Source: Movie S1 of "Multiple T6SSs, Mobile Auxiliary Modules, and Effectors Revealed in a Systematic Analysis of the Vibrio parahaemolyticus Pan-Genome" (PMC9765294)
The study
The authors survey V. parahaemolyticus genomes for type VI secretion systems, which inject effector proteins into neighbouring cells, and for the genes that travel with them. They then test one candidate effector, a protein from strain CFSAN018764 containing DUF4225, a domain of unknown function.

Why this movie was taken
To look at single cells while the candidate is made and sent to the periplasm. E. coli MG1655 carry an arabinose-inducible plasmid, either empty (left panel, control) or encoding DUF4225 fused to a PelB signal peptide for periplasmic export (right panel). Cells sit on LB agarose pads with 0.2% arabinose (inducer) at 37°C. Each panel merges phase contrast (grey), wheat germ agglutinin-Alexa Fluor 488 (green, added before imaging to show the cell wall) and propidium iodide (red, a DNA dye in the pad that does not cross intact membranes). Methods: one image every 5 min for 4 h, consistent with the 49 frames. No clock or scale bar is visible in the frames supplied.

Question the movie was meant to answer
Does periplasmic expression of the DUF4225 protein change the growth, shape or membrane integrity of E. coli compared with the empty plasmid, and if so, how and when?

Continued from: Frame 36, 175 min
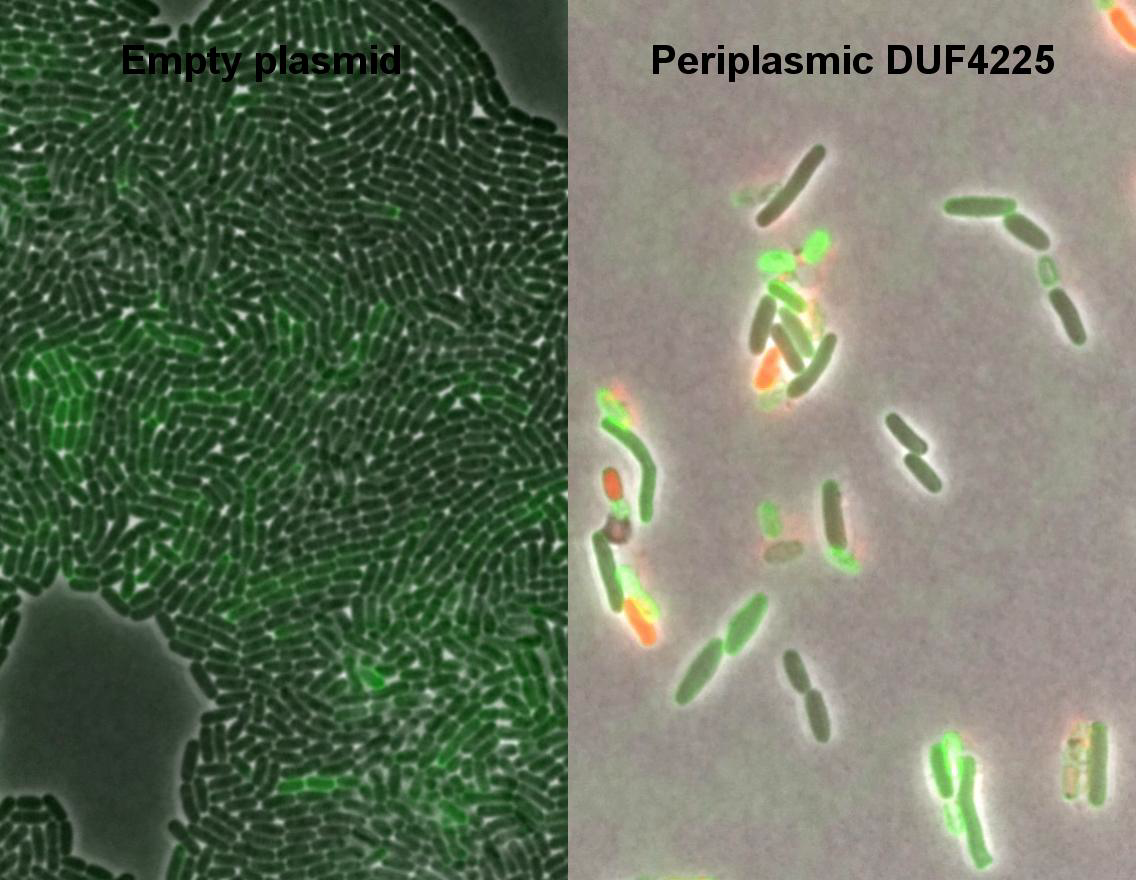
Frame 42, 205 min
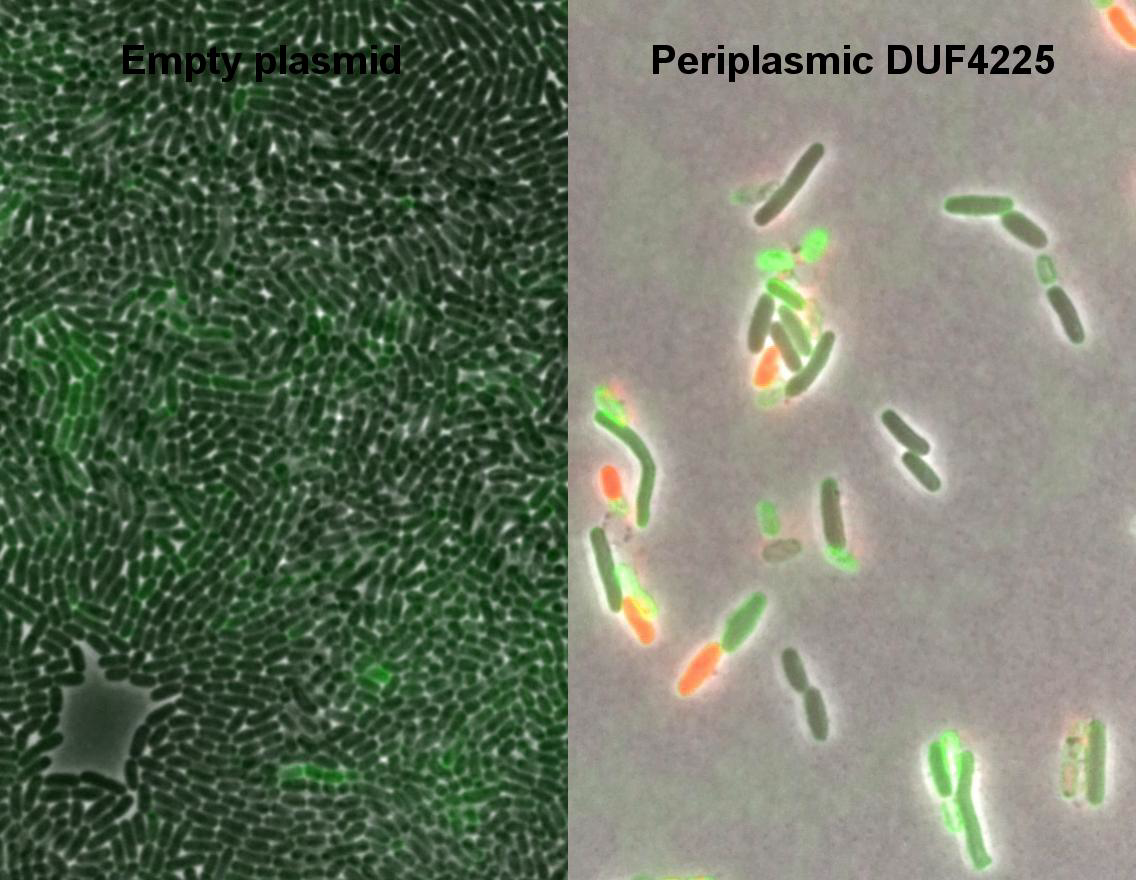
Envelope failure continues one cell at a time in the DUF4225 strain, and this interval shows both a leak and a burst. In the broad, lectin-labelled pair, the lower rod begins filling with propidium iodide at 185 min and stains strongly by 190 min, when a small bleb appears on its flank. It remains a rod and keeps its DNA while its sister excludes the dye, so the inner membrane has failed without gross loss of the wall, although the bleb suggests a small local breach.

The round body formed near 60 min smooths into a pale sphere by 180 min, about twice as wide as a rod, swells slightly by 185 min and has vanished by 190 min, leaving only specks. It bound almost no lectin, so it was probably a bare, wall-deficient protoplast that slowly took up water until it burst. Its roughly two-hour survival suggests that DUF4225 does not simply dissolve membranes, though this cell may have received little toxin.

Most other dye-excluding rods stay arrested, but the curved left-edge rod lengthens by another 12%, the long rod of the lower cluster by about 6%, and the upper rod of the mid-field pair also begins to lengthen. Control cells still grow into open space, closing the upper gap and shrinking the lower one, although crowding obscures individual divisions in the interior.

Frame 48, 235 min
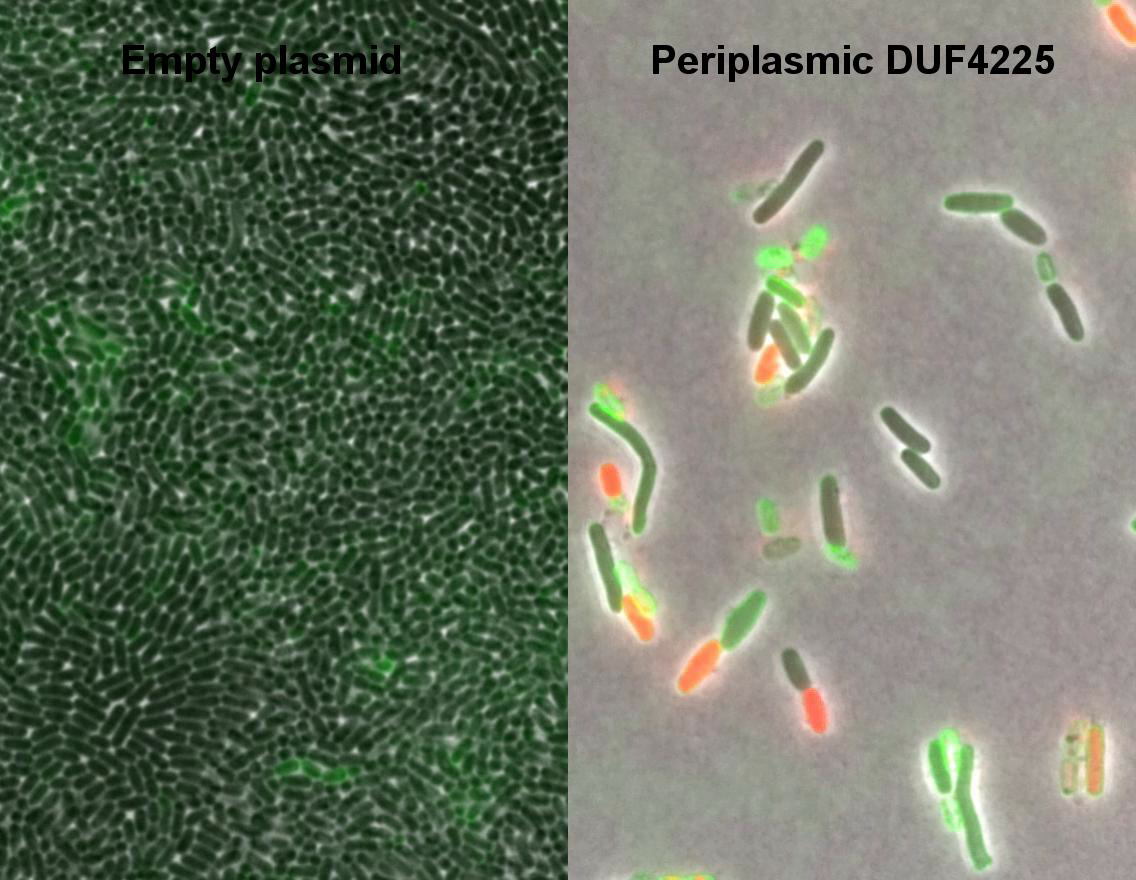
DUF4225 cells are still losing their inner-membrane barrier, and both new failures are leaks rather than bursts. In the lone pair near the broad pair, the lower rod takes up propidium iodide by 220 min and stains strongly by 225 min, while its sister excludes it. The rod beside the lower-right ghost fills more gradually, faintly from 220 min and obviously by 230–235 min. Both remain rods and shorten by about 15–20%, as expected if turgor falls while the sacculus holds. That makes seven such cells, favouring membrane injury as a main lesion, although the earlier bursts mean wall damage cannot be excluded. Most other dye-excluding rods stay arrested, but the curved left-edge rod gains another 14% and is now about twice as long as most rods, and the long rod of the lower cluster gains about 6%, both without dividing.

Control cells grow inward until the last gap closes by 235 min. Many now look shorter, probably because division outpaces elongation as nutrients run low, though crowded cells tilting upright would look similar. Overall, periplasmic DUF4225 slowed growth by about 45 min, then caused arrest in most cells and scattered envelope failure from about 50 min, with undivided elongation in only a couple of survivors.

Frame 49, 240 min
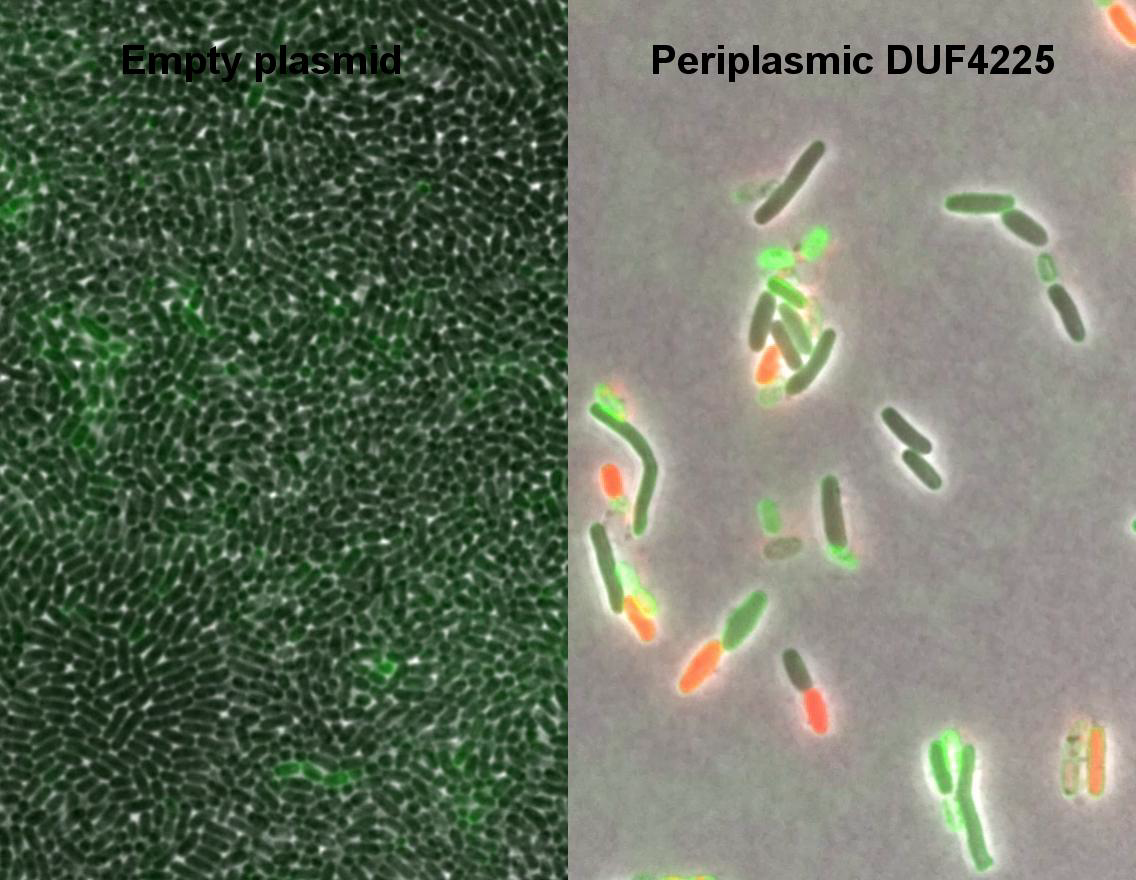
No further DUF4225 rod bursts or begins to fill with propidium iodide in the final 5 min, but the last one to leak, beside the lower-right ghost, keeps brightening by about a third. Its slow uptake suggests a small inner-membrane lesion rather than sudden rupture. More than a dozen phase-dark rods still exclude the dye, and the seven leaky ones keep a rod shape. Most survivors are therefore arrested without gross membrane rupture, but whether they are still viable cannot be told from dye exclusion; 5 min is too short to show growth in the few that had been lengthening.

Control cells fill the field, and neighbours and lectin-bright patches keep nearly the same arrangement. The layer is barely expanding sideways now, probably because crowding and nutrient depletion slow growth, though cells may be stacking upward.

Across 4 h, DUF4225 expression therefore harms E. coli through growth arrest in most cells and asynchronous envelope failure. Leaks with an intact rod shape favour membrane injury; the bursts could be secondary wall failure or direct wall damage. Membrane-potential measurements and peptidoglycan analysis would separate these. A cytoplasmic version would test whether export is required.

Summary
E. coli grows by expanding a thin peptidoglycan wall under turgor, while its inner membrane keeps ion gradients and excludes propidium iodide. Control cells maintain this balance: they elongate and divide, merge colonies by about 145 min and close their last gap by 235 min.

DUF4225 cells grow and divide normally at 20 min, lag by about 45 min, and mostly nearly stop by 75–95 min. From about 50 min, rods burst one by one, leaving lectin-labelled ghosts, often with propidium iodide outside that probably marks spilled DNA. Bursting peaks at 65–85 min, with two late cases at 155 and 165 min. Other rods fill with dye but stay rod-shaped; seven are visible by 240 min.

Arrest is not universal: between 120 and 240 min the curved left-edge rod lengthens by about 75% and the long rod of the lower cluster by about 40%, while the broad pair thickens before 120 min. More than a dozen rods still exclude dye at the end.

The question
Yes. Compared with the empty plasmid, DUF4225 expression slows and mostly arrests growth, then damages the envelope. The deficit appears by 45 min and is obvious at 75 and 120 min. Most rods keep their shape, but bursts produce shortened ghosts and one round body, and a few survivors elongate or widen. Integrity fails asynchronously: lysis dominates at 50–105 min, and leaks are prominent from 120 min, especially at 205–240 min.

The movie answers clearly whether and when harm occurs, but only partly how. A review lists this DUF4225 protein as a periplasmic effector that triggers cell lysis [PMC12724144]. Intact leaky rods favour membrane injury, while bursts leave wall damage possible. One field per strain, without a cytoplasmic or inactive version, cannot prove that periplasmic activity is responsible.

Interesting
1. Two rods in lectin-bright families keep elongating without a clear constriction (75, 120, 205 and 240 min). Their lectin signal falls roughly in proportion to their lengthening, as expected if new outer membrane dilutes labelled lipopolysaccharide, the WGA target in MG1655 [PMC11898776]. Lower toxin dose may permit wall growth but hinder division; ionophores block E. coli division by disturbing Min and FtsZ [PMC3793866]. I am sure of the lengthening, unsure of the cause. A tagged DUF4225 with FtsZ and septal-wall labels would test it.

2. The broad pair thickens by roughly a quarter to a third between 45 and 120 min, gaining little length after 45 min, then stops widening; its upper rod becomes lemon-shaped. Loss of MreB-guided wall synthesis is a possible cause, perhaps through depolarisation. I am confident of the widening, but it is strong in only one family. MreB imaging with a membrane-potential dye, plus muropeptide analysis, would separate depolarisation from wall cutting.

3. Paired cells, probably sisters, fail separately. In the broad and lone pairs, one fills with dye while its partner excludes it (240 min); in the slow left-edge pair, one became a lectin-poor round body at 60 min that burst by 190 min, and the other leaked at 175 min. Unequal toxin inheritance, pole age or chance could explain this; E. coli also responds unevenly to protonophores, some cells growing and others not [PMC8406135]. I am sure of the difference, not its source. Lineage tracking with single-cell toxin measurements would test it.

